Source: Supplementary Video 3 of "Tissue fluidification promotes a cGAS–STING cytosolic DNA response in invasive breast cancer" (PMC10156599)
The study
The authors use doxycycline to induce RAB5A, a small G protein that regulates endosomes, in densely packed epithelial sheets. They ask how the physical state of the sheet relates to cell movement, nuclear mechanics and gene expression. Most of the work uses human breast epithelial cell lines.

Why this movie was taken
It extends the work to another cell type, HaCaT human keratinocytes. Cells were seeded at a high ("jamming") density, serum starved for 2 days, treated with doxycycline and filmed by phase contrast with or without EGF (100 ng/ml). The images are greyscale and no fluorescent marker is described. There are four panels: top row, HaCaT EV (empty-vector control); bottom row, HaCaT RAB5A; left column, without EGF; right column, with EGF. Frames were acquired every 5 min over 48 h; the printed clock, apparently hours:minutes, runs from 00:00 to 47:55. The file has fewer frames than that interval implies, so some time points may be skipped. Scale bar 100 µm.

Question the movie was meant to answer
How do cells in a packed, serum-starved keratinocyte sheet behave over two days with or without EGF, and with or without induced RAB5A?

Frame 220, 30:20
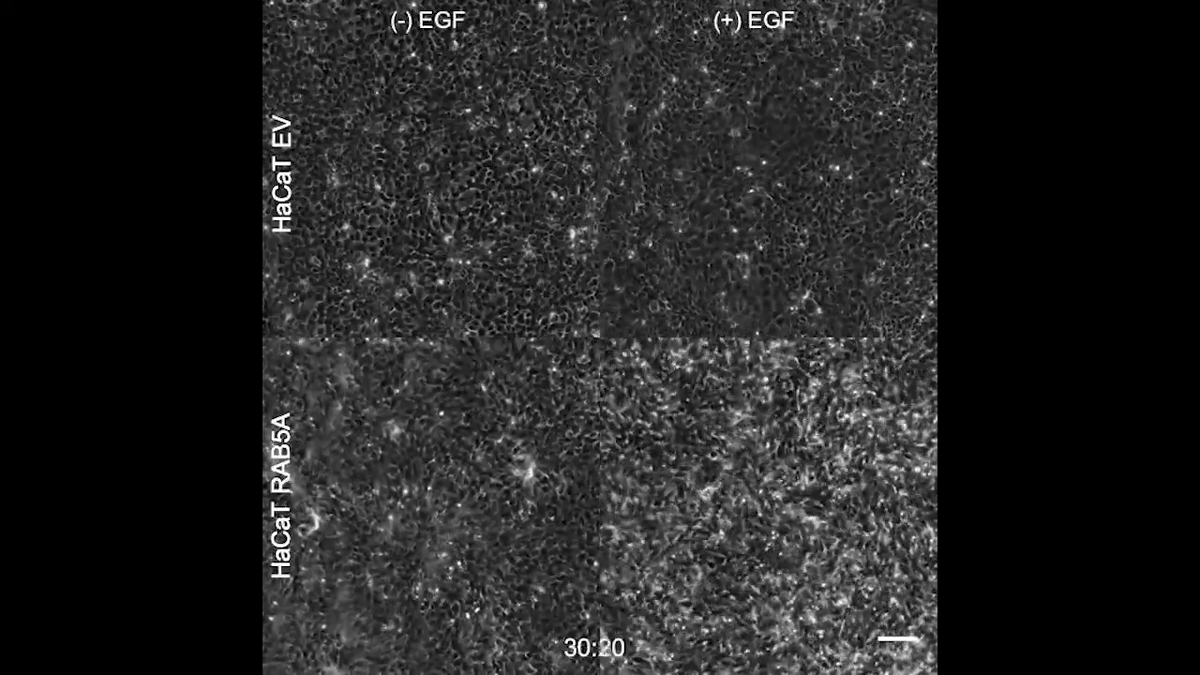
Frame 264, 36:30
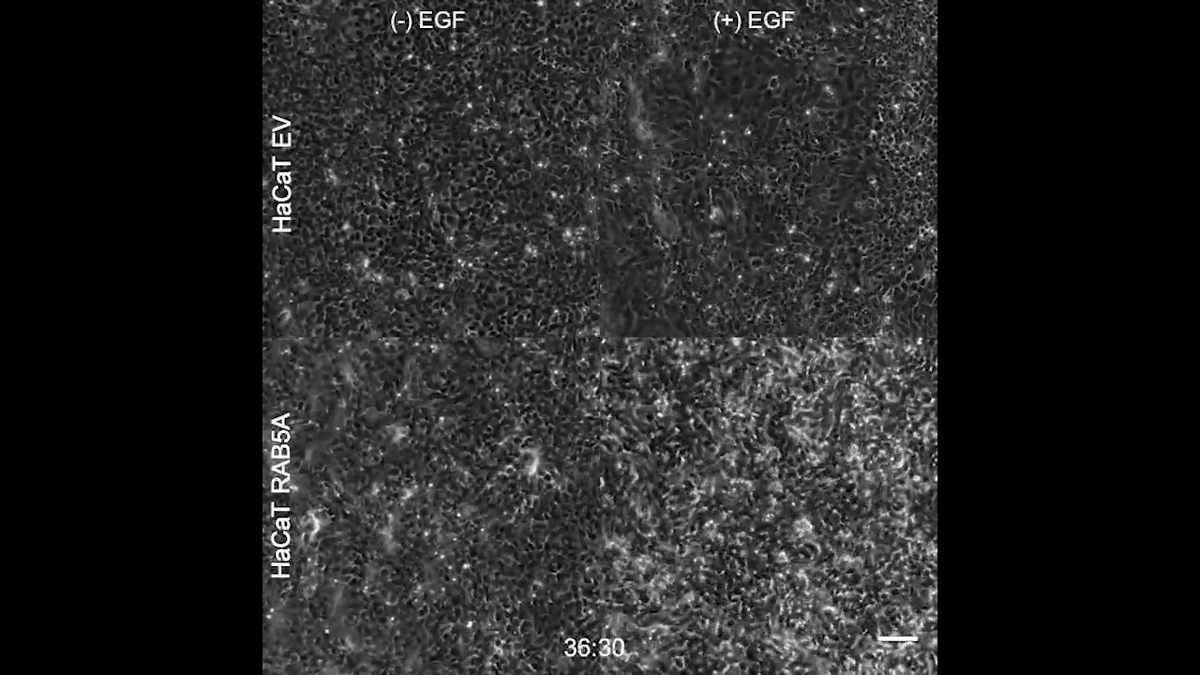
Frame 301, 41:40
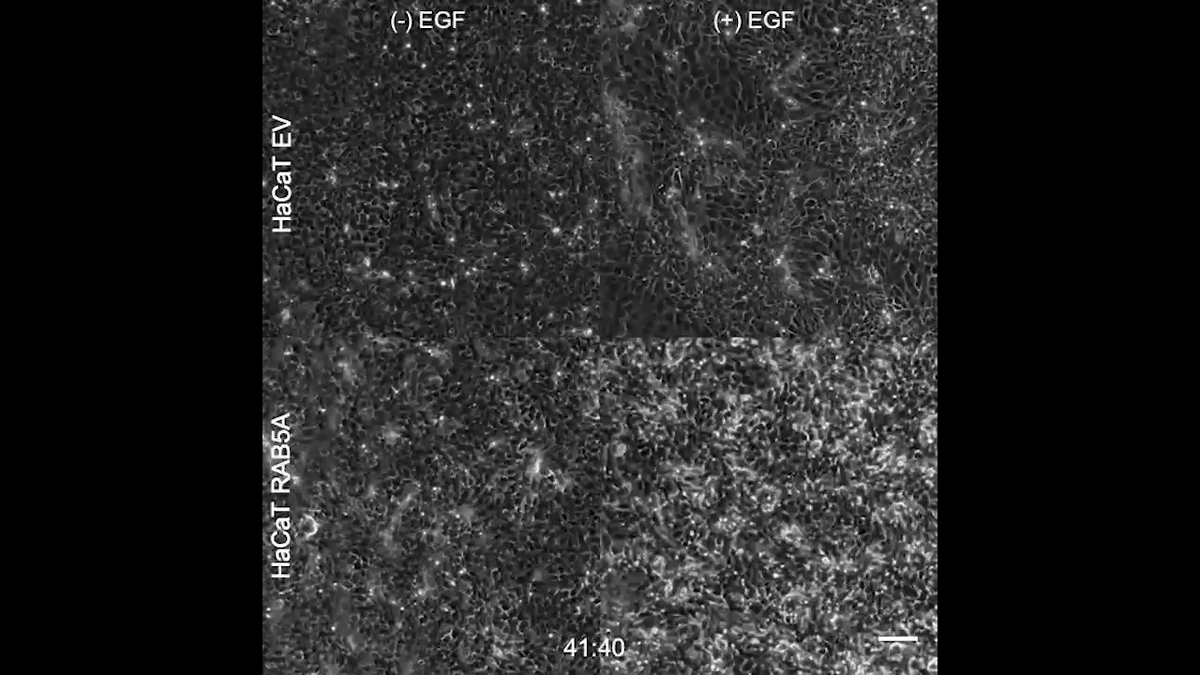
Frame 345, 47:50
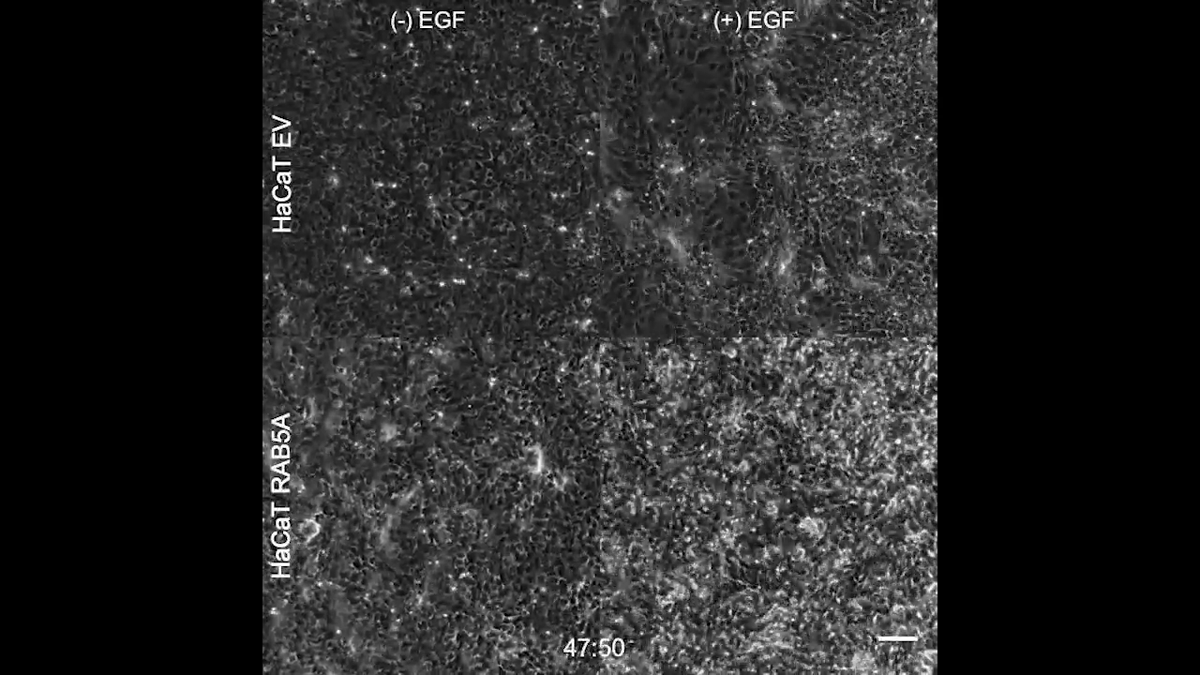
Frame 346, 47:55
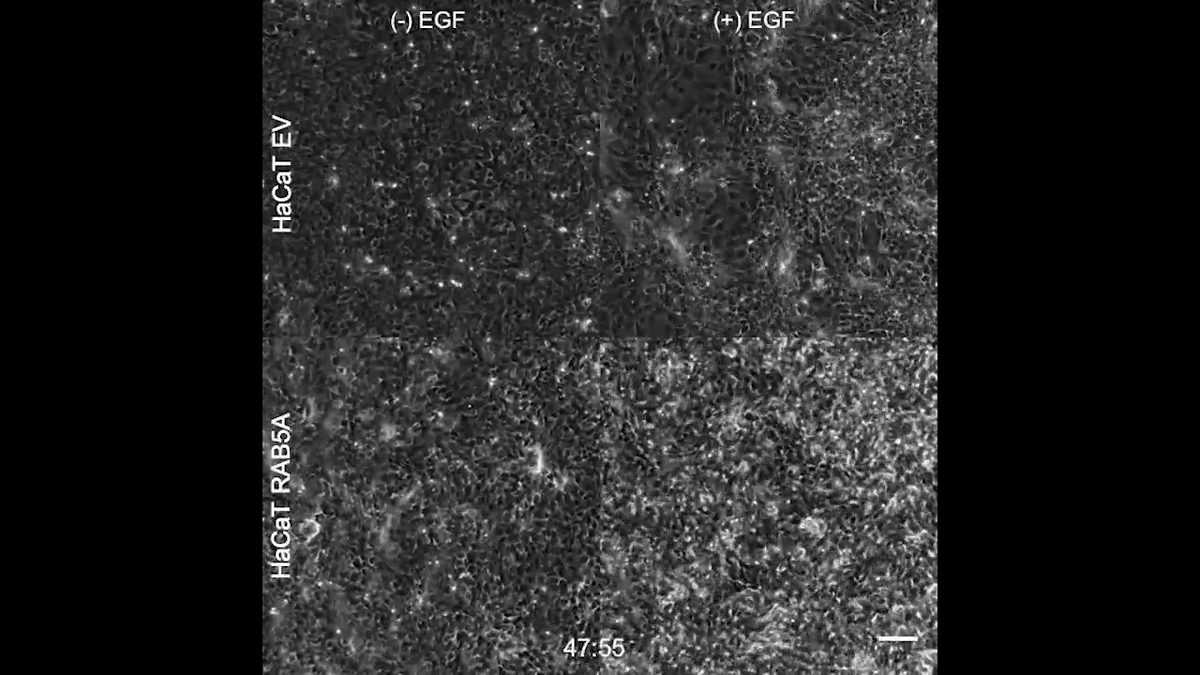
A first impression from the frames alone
A uniform moving sheet separates into bright crests and zones of large, flat cells. Seen: a layer that moved almost as one until about 30:20 develops a wavy bright crest (clear by 34:20), a neighbouring zone of large outlined cells, and a packed flank. These persist as flow fades, and by 47:50 bright bands enclose large-cell zones. My notes measured local spreading of the large-cell zone and gathering on the far flank between 36:30 and 41:40. Inference: junctions turn a speed mismatch into stretched and crowded compartments, so the control leaves the flowing state by separating into dense and sparse regions rather than refreezing evenly. Stratification or early differentiation along the crests is an alternative. The background describes no such pattern.

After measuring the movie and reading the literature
Flowing skin-cell sheet bunches into dense and sparse patches
In the one filmed field of growth-factor-treated control skin cells, a streaming sheet stretches into patches of large flat cells and crowds together elsewhere, but uneven density of this kind has already been published for the same cells and treatment.

Limits first: this is one field, without nuclear label or depth, so cell density, layering and any role of junctions cannot be tested, and no other HaCaT movie is available.

The control sheet given EGF does become patchy (1 of 1 field). Until about 31 h its brightness is as even as that of the starved control. From 33 h unevenness grows and more than doubles by 47 h; the starved and RAB5A+EGF fields show no such rise. Crops show a wavy bright crest, dark zones of large outlined cells and a finely packed right flank.

I followed the tissue backwards to ask whether cells really spread and crowd. Between 36.6 and 47 h the large-cell zones expanded and the packed flank shrank by both methods: 1.12-1.28 and 0.71 times by coarse tracking, 1.4-1.65 and about 0.6 by finer optical flow. The direction is secure, the size is not. The lower zone shrank until 41.7 h before it spread. Expanded tissue is darker and coarser; both matches exceed every one of 500 shifted maps. The upper crest drifts with the tissue beneath it, which argues against tilt or illumination. Crest compression is weaker evidence: optical flow finds it in two of three crests, coarse tracking in none. A second cell layer remains possible.

The reader's larger idea, that the sheet leaves its flowing state by separating, is not supported. Patches begin while drift is still 26-30 µm/h. What fades is the common drift, from 33 to 5 µm/h; movement relative to it stays at 11-14 µm/h. The paper's own plot shows the same. Nor is uneven strain special to the control: RAB5A+EGF has more of it at 12-24 h, and its brightest tissue is also compressed. What it lacks is the large ordered pattern.

The source paper, where read, does not describe this in HaCaT, though it reports density fluctuations in fluidised breast cells and calls them an invariable companion of flocking. A 2025 paper on the same cells, starvation and EGF dose reports densely packed and sparse regions coexisting throughout collective motility, with labelled nuclei and quiet starved controls. Earlier work showed compression, thickening and thinning at well scale and late reversal of flow linked to crowding.

The core is real and already known. Left over are narrow ridges that travel with the tissue and grow as drift fades, in one field. Nuclear counts and z-stacks in several fields would separate strain from stratification.

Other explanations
(a) Stratification or early differentiation along crests: about 25% as a contributor; needs z-stacks and markers, neither available; can coexist with compression, and the upper crest (0.90-1.06x) shows little compression. (b) Density differences made elsewhere in the well and carried in: about 30% as a contributor; material does enter (55% of the final field traceable to 30 h, 80% to 36 h), but new strain is measured inside the field. (c) Focus, tilt or illumination: under 5%; crest travels with tissue, starved panel flat. (d) Codec smoothing: under 5% for the late pattern; it may affect early EV+EGF frames (texture wavelength 23.5 µm at 0 h, 20.7 by 5 h). (e) Cell loss or extrusion letting neighbours spread: about 15% as a contributor, untested.

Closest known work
Nearest: PMC12866692 (opened; 2025). HaCaT, confluent, starved 48 h, 100 ng/ml EGF, n = 3: density variation over the entire duration of collective motility, with coexistence of densely packed and more sparsely populated regions; starved controls nearly flat. Same cells, treatment and core result. Left as new: narrow bright crests that travel with the tissue and a pattern that grows as common drift fades; not described in passages read, and its movies were not viewed. PMC9371707 (opened; 2022): serum-reawakened HaCaT sheets compress and thicken at well centre and thin at the edge; well scale, serum. PMC11023523 (opened; 2024): HaCaT density gradient, then late reversal of flow; no local ridges in passages read. PMC6131553 (opened; 2018): long-range HaCaT migration; no dense/sparse patches in passages read.

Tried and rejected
Counting dark minima as cell density: not zoom-invariant (68.6, 83.7, 100.6). Its correlation with area had the expected sign but is not used. Whole-panel texture spread: does not separate EV+EGF (1.9-2.1) from EV-EGF (up to 1.9) late, so texture is used only within the panel. Optical flow without masking panel edges: false expansion in the still control (p95 about 1.58), fixed by interior masking (1.24). Crest compression by coarse PIV: negative. One flipped brightness map gave +0.39 and one flipped texture map -0.34: opposite sign to the match, showing strong left-right structure, so p values on few independent patches are not quoted. Manual counting in 4x crops: too blurred.

